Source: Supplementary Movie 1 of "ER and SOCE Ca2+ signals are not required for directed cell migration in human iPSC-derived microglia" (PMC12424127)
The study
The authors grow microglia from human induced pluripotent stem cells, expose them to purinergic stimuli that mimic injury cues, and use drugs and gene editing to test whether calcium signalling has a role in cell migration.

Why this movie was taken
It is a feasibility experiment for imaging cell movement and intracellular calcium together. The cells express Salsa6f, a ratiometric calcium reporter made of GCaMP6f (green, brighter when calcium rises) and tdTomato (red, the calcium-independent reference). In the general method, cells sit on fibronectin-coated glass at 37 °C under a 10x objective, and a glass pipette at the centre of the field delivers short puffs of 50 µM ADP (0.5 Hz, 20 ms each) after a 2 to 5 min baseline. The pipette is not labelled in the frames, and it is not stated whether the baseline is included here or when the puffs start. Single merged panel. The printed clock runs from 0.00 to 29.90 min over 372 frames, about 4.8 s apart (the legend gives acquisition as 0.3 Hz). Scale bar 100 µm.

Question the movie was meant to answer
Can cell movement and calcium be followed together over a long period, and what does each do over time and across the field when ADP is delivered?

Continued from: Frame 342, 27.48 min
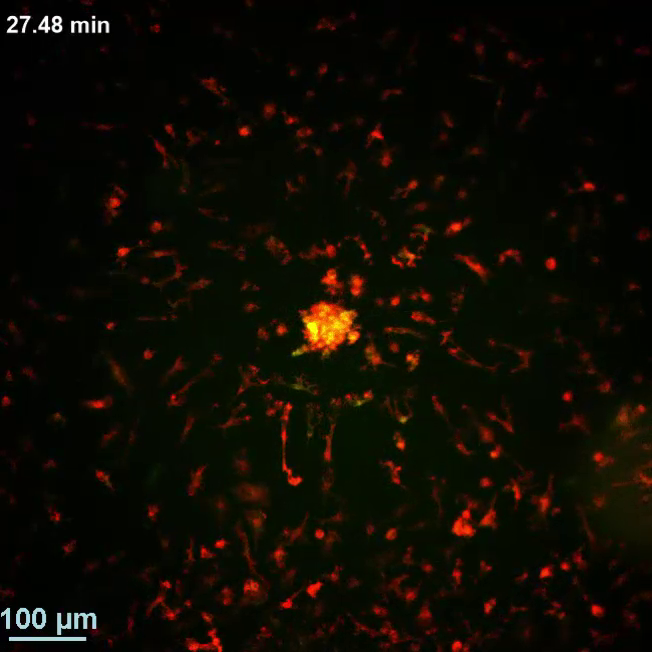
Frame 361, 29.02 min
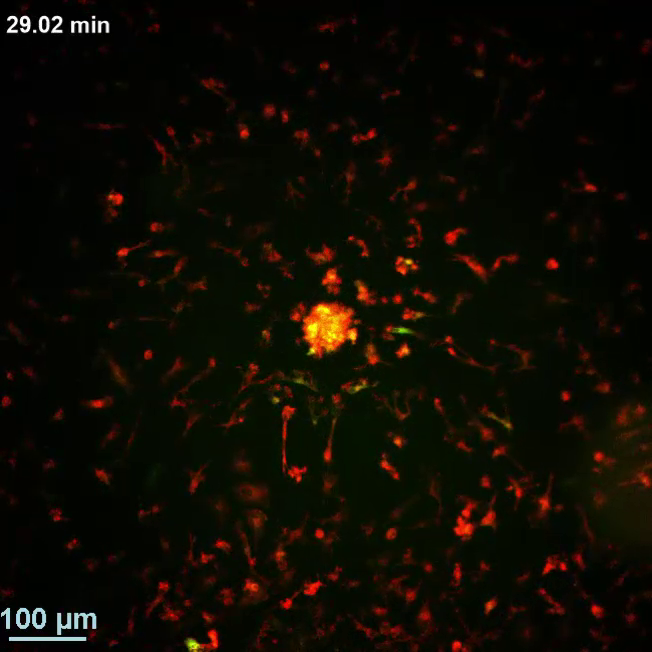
The aggregate is finishing the docking it began: the cell below the cluster retracts its GCaMP6f-rich tail by roughly 20 µm and sinks into the margin, consistent with rear calcium assisting actomyosin contraction and detachment. A cell on the flank also appears to travel about 25 µm to the cluster's edge, which has rounded further. Calcium inside stays high but patchy, with a new bright region near the top, and a marginal lobe quiets and then flares again at 28.53 min.

Around the cluster, microglia still fire one by one. A rounded cell about 110 µm away pulses at 27.97 min and moves roughly 10–15 µm inward over the next minute as GCaMP6f falls. A radial cell at about 100 µm fires for a single frame at 27.80 and again at 29.02 min, a little over a minute apart, and stays in place between them, so a pulse need not produce a step. Its second pulse is strongest behind its inward-facing end.

Inward movement remains selective: one small group above elongates sideways without clear approach, and the long strand below persists without advancing, which favours an anchored tether.

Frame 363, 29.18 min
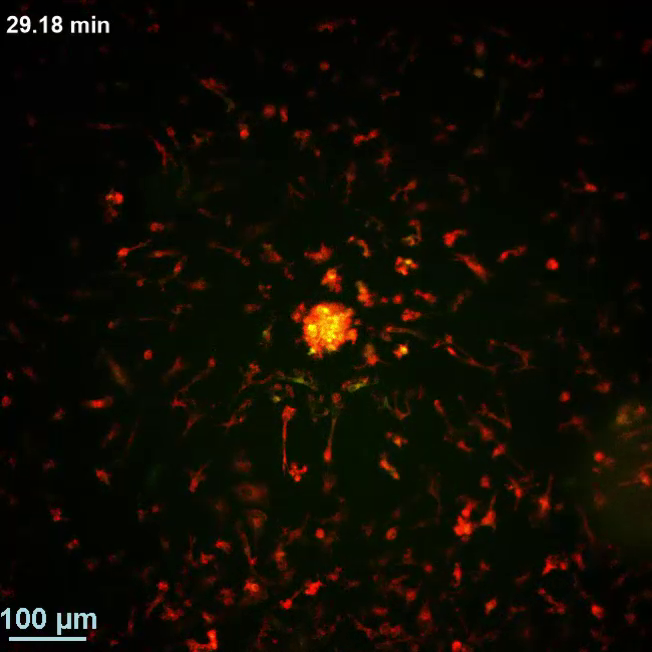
The microglia show how briefly their calcium can rise. The radial cell about 100 µm from the cluster, which fired at 29.02 min, is already mostly back to tdTomato by 29.10, so its visible pulse lasted only one frame, about ten seconds at most. A cell far below, near the edge of the field, also loses its bright GCaMP6f signal in that step. Falls this fast suggest a short store release cleared by pumps, with little sustained Orai entry. At about 5 s per frame, other brief pulses could be missed.

An elongated cell about 250 µm away on the same side stays raised at 29.10 and falls by 29.18, so neighbours keep separate schedules. In the cluster, calcium stays high overall, while the marginal lobe that flared at 28.53 quiets again and the bright patches redistribute.

Bodies barely move, including the radial cell, so its pulse produces no visible step within these ten seconds; a delayed effect remains possible.

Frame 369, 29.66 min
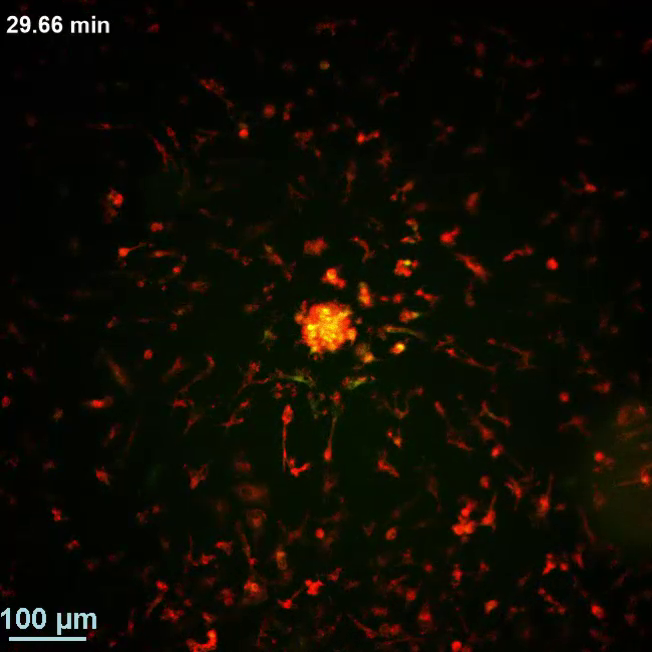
The microglia end much as they have been for minutes: a held cluster, slow selective approach, and brief calcium pulses on separate schedules. About 200 µm from the cluster, an elongated cell fires at 29.42 min, most strongly at one end, and is low again at 29.50. A far cell pulses at 29.34, and a small one about 150 µm away at 29.58. With no spreading order, these fit each cell crossing its own store-release threshold rather than an ADP wave.

The radial cell about 100 µm away, apparently the one that fired at 29.02 min, raises GCaMP6f relative to tdTomato again at 29.66. An interval near 40 s suggests fairly quick store refilling and receptor recovery, and it still barely advances.

Beside the cluster, one cell gains GCaMP6f as it shifts roughly 5 µm inward. A small group above moves a few micrometres outward, so attraction remains incomplete. Cluster calcium stays high and patchy, with one flank lobe rising, probably reflecting individual cycling.

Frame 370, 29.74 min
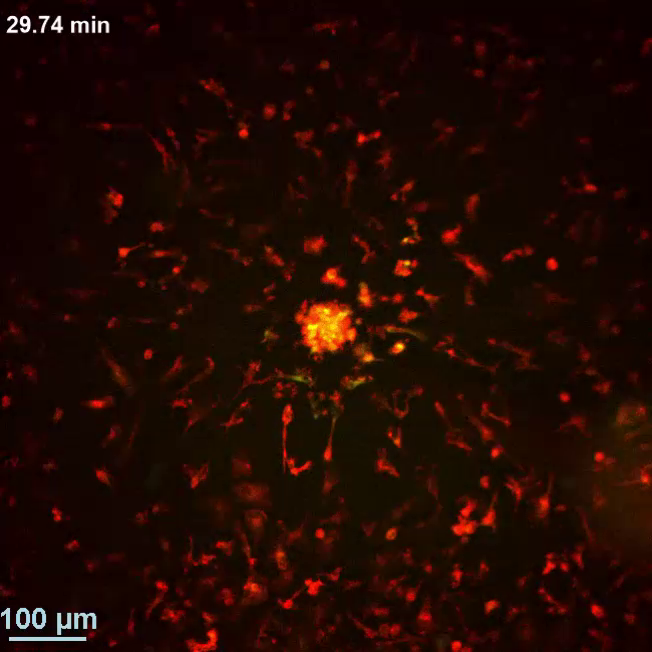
The radial microglia about 100 µm from the cluster holds its second calcium rise into a second frame. tdTomato and the background lift across the whole field for this one step, which makes every cell look lower in calcium, but this cell's own GCaMP6f signal stays as strong at 29.74 as at 29.66 min. The rise is weaker than its single-frame pulse at 29.02 and lasts longer, so one cell can produce calcium events of different shapes, perhaps through slower release or some Orai entry; the signal cannot separate these.

A neighbour just beyond it does end a pulse here: its outward end, bright in GCaMP6f at 29.66, is dark again within about five seconds, which suggests a small, local store release cleared quickly by pumps. The bright rounded cell nearby keeps its high GCaMP6f.

Cluster calcium stays high and patchy, and no cell body moves measurably, as expected over five seconds.

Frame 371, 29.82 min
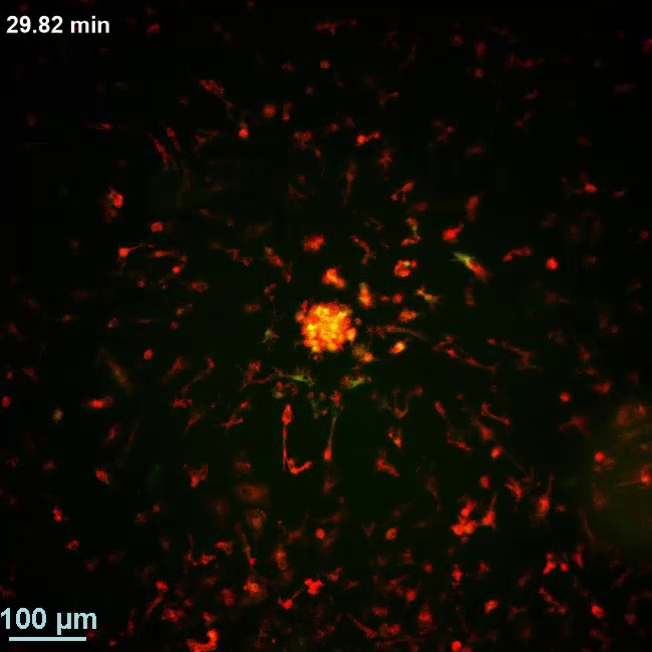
The microglia again trade short calcium pulses, each cell on its own schedule. About 200 µm from the cluster, the elongated cell that fired at 29.42 min fires again 24 s later, lighting up its thin, branched end while its body stays mostly tdTomato. That suggests release or entry concentrated in the process, although an overlapping cell would look alike. A small cell about 140 µm away on the same side and a far cell on the opposite side also gain GCaMP6f, while cells between stay low, so no wave is apparent. The brief tdTomato lift across the field has ended, but that return is too uniform to explain these single-cell rises.

The radial cell 100 µm away now loses GCaMP6f, so its second rise lasted about two frames, roughly ten seconds. Clearance by pumps can explain such a fall without prolonged Orai entry. Bodies hold position, and the cluster stays high, with one flank lobe brightening.

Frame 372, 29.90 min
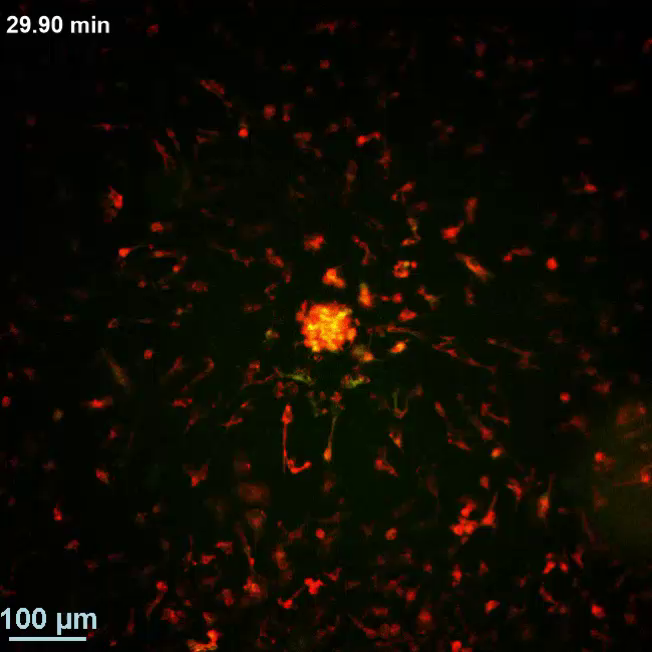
The microglia close the movie still signalling cell by cell. The elongated cell about 200 µm from the cluster loses the GCaMP6f signal in its branched end within one frame, while its body, which had brightened more weakly at the same time, stays modestly raised. Calcium may have reached the body and cleared more slowly there than in the thin process, though separate release or an overlapping cell remains possible. The small cell 140 µm away also fades.

Two others take over below the cluster. A curved cell about 140 µm away gains GCaMP6f mainly in one arm, and a radial cell slightly farther out rises along both its body and its thin inward process, while the long-stranded cell beside it stays low. Such selective firing fits individual store-release thresholds rather than an ADP wave.

Cluster calcium remains high, although one flank lobe eases. No body advances measurably in five seconds, so these pulses cannot be tied to movement. Over the half hour, long-range recruitment lasted only as long as the shared calcium plateau, while the central aggregate kept growing afterwards among cells that pulsed separately, with no fixed relation between one pulse and one step.

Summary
In microglia generally, ADP acts through P2Y receptors, chiefly Gi-coupled P2Y12, to release stored calcium, open Orai channels and remodel actin. Here, cells within about 150 µm already crept inward at roughly 4 µm per minute before 2 min, possibly toward leaked ADP. At 2.10 min a calcium front spread outward from the centre at around 15 µm per second across one half of the field, probably marking the start of puffing; the dense opposite half mostly stayed low beyond 250 µm. GCaMP6f relative to tdTomato fell by 5 min to a raised plateau, joined from about 12 min by cells below the cluster, and then dropped almost everywhere between 14.8 and 15.3 min. During the plateau, responding cells drifted inward even from beyond 250 µm. Afterwards, cells beyond 150 µm stopped and briefly retreated, while nearer cells kept arriving at about 3–5 µm per minute. The cluster kept high, patchy calcium, absorbed a satellite group by 25.9 min and ended as a rounded aggregate; outlying cells pulsed individually. Short-range movement was probably sustained by residual ADP or cluster cues, helped by adhesion.

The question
Yes for feasibility: both can be followed for 30 minutes. Calcium spread over several hundred micrometres within seconds (2.10–2.5 min), whereas movement built over minutes. At the population level, long-range inward movement and raised calcium ended together at about 15 min. In single cells the link is loose: cells advanced with high or low calcium, and some pulsed without moving.

It only partly answers what ADP does. Puff start and end are inferred, not stated, and there is no vehicle puff or receptor block. Loss of ADP could end calcium and movement separately, so the movie cannot show whether calcium is needed for migration. Stacking makes aggregate calcium unreliable, and frames 5 s apart can miss brief pulses.

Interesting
First, the shared calcium plateau collapsed near 15 min and distant recruitment stopped, yet the aggregate kept gathering near cells. ADP delivery probably ended, leaving a short-range cue such as ATP from clustered cells. In the paper's second movie, distant cells kept converging for an hour, so stopping is not inevitable. Confidence is moderate for the loss of ADP and low for ATP. Switch puffs off at a known time, add apyrase, and image an extracellular ATP sensor.

Second, during the plateau, cells 110–200 µm out had GCaMP6f shifted slightly toward their outward side relative to tdTomato; the shift was absent before 2 min and after 16 min. Rear calcium may aid contraction and detachment. I am fairly confident of the bias, less so of its cause, because it is below a micrometre on average there. Measure front-to-rear ratios at higher magnification, with myosin inhibition or local calcium uncaging.

Third, one elongated cell about 200 µm away pulsed about every 30 s, each pulse lasting about a frame, from roughly 9 min to the end, through the general fall and with little advance. This suggests an internal store-release cycle needing little ADP. I am confident of the rhythm, but not of the cause. Image faster, and block IP3 receptors, SERCA or Orai.

